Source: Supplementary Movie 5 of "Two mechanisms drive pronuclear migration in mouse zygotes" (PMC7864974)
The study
The authors inject mRNAs for fluorescent markers into mouse eggs, fertilise them in vitro and film the live zygotes by confocal microscopy, to find out how the male and female pronuclei, which form away from the cell centre, are brought together.

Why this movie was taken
Rab11a marks vesicles that the authors were testing for a role in pronuclear movement, so they looked at it at high resolution around the male pronucleus. No drug or inhibitor is mentioned for this zygote. White/grey is mScarlet-Rab11a; magenta is H2B-EGFP (DNA), here the male pronucleus. Single panel showing part of one zygote; the black area is outside the cell. The printed clock runs from -3 to 48 min, with 0 min being pronuclear formation; 18 frames, about 3 min apart. The matching figure is a projection of seven sections 1.5 µm apart; whether the movie is the same is not stated. Scale bar 10 µm.

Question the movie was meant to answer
Where is Rab11a in the region around the male pronucleus, and does its distribution change over time?

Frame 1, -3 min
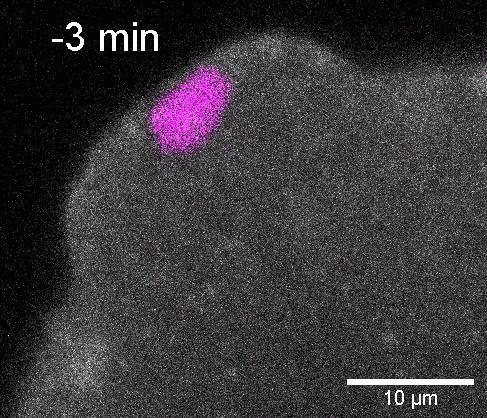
A mouse zygote is about to build its male pronucleus. The fertilising sperm leaves its DNA just under the egg surface, where protamines are exchanged for histones; H2B-EGFP, made from injected mRNA, can therefore mark the paternal chromatin. A nuclear envelope then encloses it, and the pronucleus swells and moves inward to meet the female one. Work in mouse eggs shows that actin, myosin and microtubules can all move large structures. In oocytes, Rab11a, a GTPase of recycling endosomes, marks vesicles that carry actin nucleators and travel on the filaments with myosin Vb. The movie asks whether such vesicles gather around the male pronucleus and whether their distribution changes.

Three minutes before pronuclear formation, the paternal chromatin is still a compact, elongated mass of roughly 5 by 7 µm, lying almost against the cortex. The surface bulges over it between two shallow indentations, probably the fertilisation cone, an actin-rich protrusion that sperm chromatin is known to induce. mScarlet-Rab11a is mostly diffuse in the cytoplasm, slightly stronger in patches along the cortex, with only a few faint spots deeper in. No rim or cluster surrounds the chromatin, so Rab11a vesicles have not visibly collected there, although small or dim ones could be lost in the noise.

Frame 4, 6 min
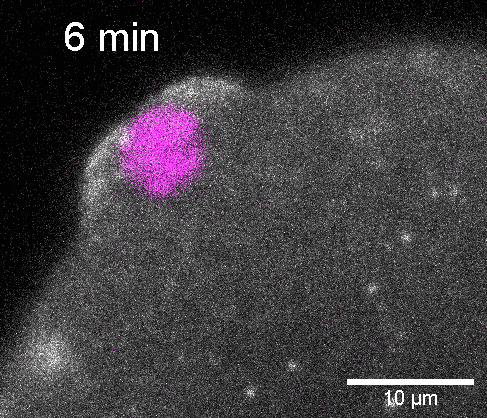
The paternal chromatin is decondensing into a male pronucleus: between -3 and 6 min the H2B-EGFP mass changes from an elongated body to a nearly round one about 7 µm across. This fits histone-packed chromatin expanding as a nuclear envelope forms and imports protein, although the envelope itself is unlabelled. The pronucleus still sits just beneath the surface, so it has not left the cortex, but the retracting cone already carries it inward: its centre goes from almost 5 µm outside the line joining the two indentations to level with that line.

The bulge over it narrows from nearly 30 to under 20 µm between its indentations, perhaps through actomyosin contraction of the fertilisation cone. But the outline is smooth at 0 min, so a shift in focal plane may contribute. mScarlet-Rab11a strengthens along the cone cortex on both sides of the pronucleus by 6 min, with a small spot at its outer edge, suggesting local recruitment or retention of Rab11a membranes. Discrete Rab11a spots, probably vesicles or clusters, are plentiful deeper in the cytoplasm at 0 min and sparser afterwards, so their scarcity at -3 min need not mean absence. None forms a rim around the pronucleus.

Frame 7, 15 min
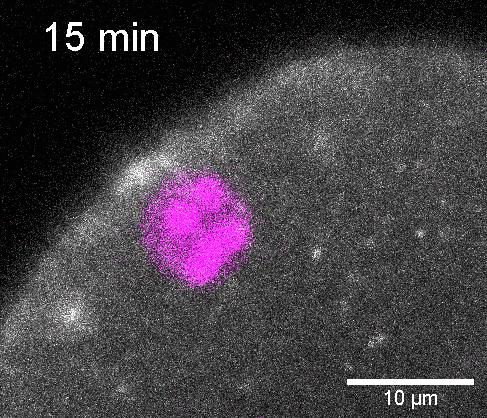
The fertilisation cone is being resorbed, and the male pronucleus moves out of it into the cell body. Between its indentations the cone narrows in every frame, from about 19 to 15 µm by 12 min, while its height falls from nearly 5 to 3 µm; at 15 min it lies almost flush with the surface. This steady course supports real contraction over the focal shift I raised earlier. Cortical actomyosin is the likely agent, since in mouse eggs sperm chromatin induces a cortical domain like that of polar body extrusion, an actin cap enclosed by a myosin II ring (PMC2746308), though neither protein is labelled here. The pronuclear centre passes inward through the base of the cone, shifting about 2 µm by 12 min and another 4 µm in the last 3 min, which leaves a thin layer of cytoplasm beneath the cortex. Cone flattening could provide the first push.

mScarlet-Rab11a condenses with the cone, from a band on both flanks into one bright cortical patch about 6 µm wide, directly behind the pronucleus. Its brightest part rises from roughly 2.6 to 3.2 times the deep cytoplasm, but the total excess over neighbouring cortex does not rise, so the shrinking surface may concentrate membranes already there. Rab11a spots remain scattered, with no rim around the pronucleus.

The pronucleus swells from about 7 to 9 µm, roughly doubling in volume if spherical. H2B-EGFP becomes uneven, gathering into rounded dense bodies: either chromatin clumps or nucleolus precursor bodies, several of which form in young mouse pronuclei (PMC6101414), holding tagged histone.

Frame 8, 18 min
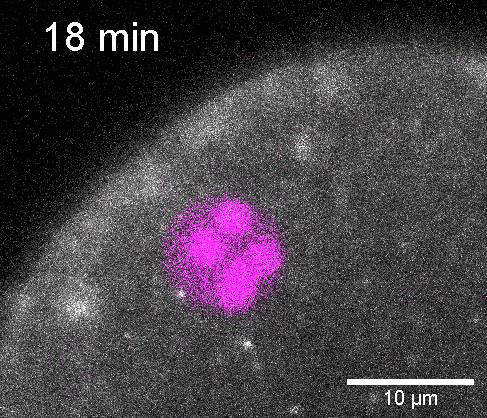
The male pronucleus keeps moving inward after its cone has flattened, shifting its centre about 3 µm in 3 min and widening the cytoplasm between it and the cortex by a similar amount. Because the surface was already almost flush at 15 min, a push from the flattening cone becomes less sufficient, though lingering cytoplasmic flow could contribute. Pulling along microtubules or transport by actin is a candidate; neither filament is labelled. The dense H2B-EGFP bodies keep their arrangement, so the pronucleus moves without obvious rotation in this view.

The bright cortical Rab11a patch fades into broader, weaker signal and stays at the cortex, so it is not carried inward; the cortex behind the pronucleus is now scarcely brighter than the cortex on either side. Dispersal or movement out of focus could explain the loss. One small Rab11a spot now touches the pronuclear edge and another lies about 2 µm beyond it. These may be chance encounters, and still no rim forms.

The pronucleus swells to roughly 9.5 µm, and its H2B-rich bodies become rounder and more distinct from the dimmer space between them, as expected if they are nucleolus precursor bodies, though chromatin clumps remain possible.

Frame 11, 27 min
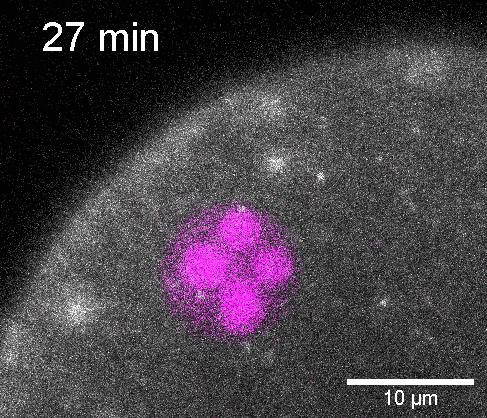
The male pronucleus slows after its early inward run while it keeps growing. Its centre shows no clear inward progress from 18 to 24 min, then shifts about 1 µm by 27 min, against about 3 µm in the 3 min before 18 min. The fast phase thus ended soon after the cone flattened, which keeps cone-driven flow plausible as the first push; slower filament-based transport may follow.

The pronucleus swells from about 9.5 to 10.7 µm, roughly 40% in volume if spherical, probably through nuclear import. Two joined H2B-EGFP bodies separate in view by 21 min, and the four dense bodies, each some 3 to 4 µm across, keep their arrangement.

Small Rab11a spots appear at different places on the pronuclear edge, and at 27 min one overlaps it, probably from above or below. This suggests brief or chance contacts, since no rim builds. A larger Rab11a cluster drifts closer, its gap to the pronucleus narrowing from about 5 to 4 µm, partly through swelling; another near the cortex stays put.

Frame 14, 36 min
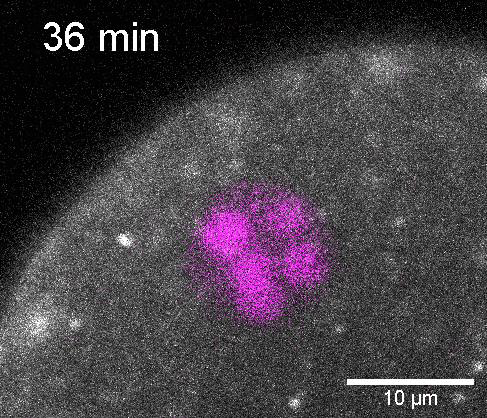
The male pronucleus starts moving again and turns as it goes. A small step at 30 min is shared by a nearby cortical Rab11a cluster and is probably cell drift, but by 36 min the pronucleus has shifted about 3.5 µm, more along the cortex than inward. Its four H2B-EGFP bodies turn together by roughly 20° after 30 min. The cortical clusters drift in the opposite sense, so whole-cell rotation explains this poorly. Off-centre pulling or cytoplasmic flow could produce both movements. Tilt or motion through the imaged depth probably contributes, because one body dims and the summed H2B-EGFP signal falls by about a fifth.

Rab11a vesicles become abundant at 30 min, with about a dozen bright spots mainly on the deep side of the pronucleus, some in short rows, suggesting travel along tracks or one moving vesicle caught in successive sections. One also overlies the pronucleus between its bodies. Most are gone by 33 min, when one bright spot sits at the pronuclear edge; none does at 36 min. Vesicles thus pass nearby without forming a lasting rim, although a focus change could mimic the burst.

The pronucleus swells slightly, to about 11 µm, so import probably continues.

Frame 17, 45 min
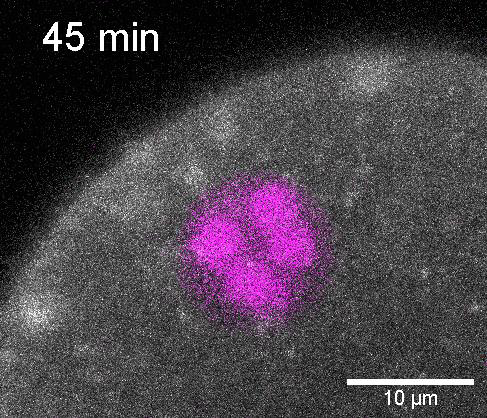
The male pronucleus stalls again and turns back while it keeps growing. Its centre ends within about 0.5 µm of where it was at 36 min, so migration remains intermittent. The four H2B-EGFP bodies turn the opposite way from before, by roughly 15°, and end close to the orientation they had at 30 min. The pronucleus thus rocks rather than spins steadily, as expected from weak or balanced forces. The body that had dimmed brightens and the summed H2B-EGFP signal recovers, which supports tilt or movement through the imaged depth rather than loss of histone, so part of the apparent turning in both directions may be tilt.

The pronucleus swells to about 12 µm, adding roughly a quarter to a third to its volume if spherical, probably by continued import. Its bodies broaden to about 4 µm and crowd together in view, so they may be growing and touching.

Rab11a spots keep changing between frames: several dot the deep side at 39 and 42 min, leaving mostly faint ones at 45 min, including one or two at the pronuclear edge. A cluster on the cortical side brightens until 42 min and then dims; its gap narrows from between 2 and 3 µm to about 1.5 µm, partly through pronuclear swelling, so its approach does not demonstrate transport. Rab11a still forms no rim.

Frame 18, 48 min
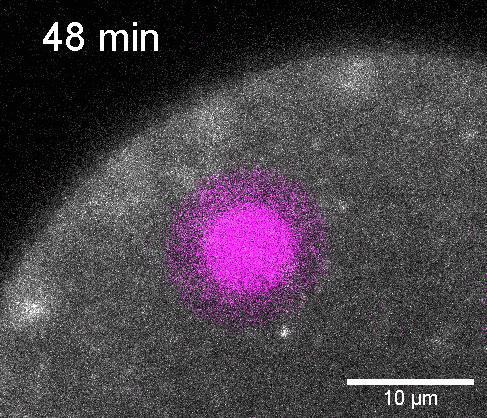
The male pronucleus now holds one central, nearly round H2B-EGFP body about 7 µm across inside a dimmer zone, where four bodies stood apart 3 min earlier. They have most likely coalesced. Four spheres with the sizes seen at 45 min would together make one of about 6 µm, somewhat short of the new body but close given blur and any body hidden in depth. Four bodies spread in a ring should look like a bar, not a smooth disc, if the pronucleus merely tipped on edge; overlap in view is therefore less likely, though one frame cannot exclude it. In another untreated zygote from this study, both pronuclei likewise replace several H2B-rich bodies with one central body that lasts for more than an hour. In mouse zygotes, nucleolus precursor bodies fuse from several small ones into a single large one (PMC6101414), so these are probably such bodies holding tagged histone rather than recondensing chromatin, but no nucleolar marker is present. The pronucleus keeps swelling, to about 12.5 µm.

Its shift of under 1 µm is little more than the drift of the cortical Rab11a clusters, so migration remains stalled in this view.

One bright Rab11a spot sits 1 to 2 µm outside the deep edge and a fainter one lies nearly 2 µm away, while the nearby cluster fades by dispersing or leaving focus. Rab11a stays in lasting cortical patches and changeable cytoplasmic spots, without a pronuclear rim. That leaves brief vesicle contacts possible, but tests no role in movement.

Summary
After fertilisation, the egg rebuilds compact sperm chromatin into a male pronucleus and moves it inward to meet the female one. Here the H2B-EGFP-marked chromatin starts compact, almost against the cortex, under a bulge that is probably the fertilisation cone (-3 min). It rounds up by 6 min and then swells from about 7 to 12.5 µm by 48 min, roughly fivefold in volume if spherical, probably through nuclear import.

The cone narrows from about 30 µm at -3 min to 19 µm at 6 min and 15 µm at 12 min, and is nearly flush at 15 min. The pronucleus first moves in with the retracting cone, passes its base after 6 min, and then moves fastest: about 4 µm from 12 to 15 min and 3 µm more by 18 min. By then it has made most of its inward journey. It slows, turns and shifts mainly along the cortex at 30–36 min, then turns back and stalls. It ends with its centre about 13 µm below the surface. A push from the flattening cone followed by weaker filament-based forces is plausible, but no filament is labelled. The female pronucleus is never seen, so union is not shown.

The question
Rab11a concentrates at the cortex behind the male pronucleus, and this enrichment is transient. mScarlet-Rab11a is otherwise mostly diffuse in the cytoplasm, with cortical patches and scattered spots, probably vesicles or clusters. Signal strengthens along the cone cortex on both sides of the pronucleus by 6 min, condenses by 15 min into a patch directly behind it, about three times as bright as the deep cytoplasm, and by 18 min, as the pronucleus moves away, scarcely exceeds the neighbouring cortex. Between 6 and 15 min the patch gets brighter but not larger in total signal, so contraction may gather membranes already there. Deeper spots vary, with a burst at 30 min and few by 33 min. Some touch or overlie the pronucleus (18, 24, 27, 30, 33, 45 min), but no lasting rim forms through 48 min. The cone enrichment is clear; recruitment, vesicle paths and brief contacts are not, given noise, possible focus changes and 3 min sampling. Any role in movement is untested here.

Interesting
First, the fast inward run overlaps the end of cone flattening and continues to 18 min. The cone may push directly, with flow or actin assembly near the Rab11a patch adding force. Another zygote of this study shows the actin nucleator Spire2 in a ring that closes behind the pronucleus into one patch, much as Rab11a does here. I am fairly sure of the timing, not the cause. Imaging actin and cytoplasmic flow, then blocking cone contraction or Rab11a separately, would test this.

Second, four round H2B-rich bodies persist for about half an hour and give way to one central body at 48 min. Coalescence of nucleolus precursor bodies is the likely reading: they fuse into a single one in mouse zygotes (PMC6101414), and both pronuclei of another untreated zygote in this study go through the same change. I am fairly confident of the merger, less of the bodies' identity. Finer volumetric imaging with a nucleolus-precursor marker would settle it.

Third, the pronucleus turns roughly 20° during its 30–36 min shift, while cortical clusters drift the opposite way, and turns most of the way back by 45 min. Off-centre pulling or local flow that changes direction could rock it; my confidence is moderate, because the H2B-EGFP signal dips and recovers at the same time, as tilt or movement in depth would cause. Tracking the pronucleus in three dimensions with microtubules labelled, with and without dynein inhibition, would test it.

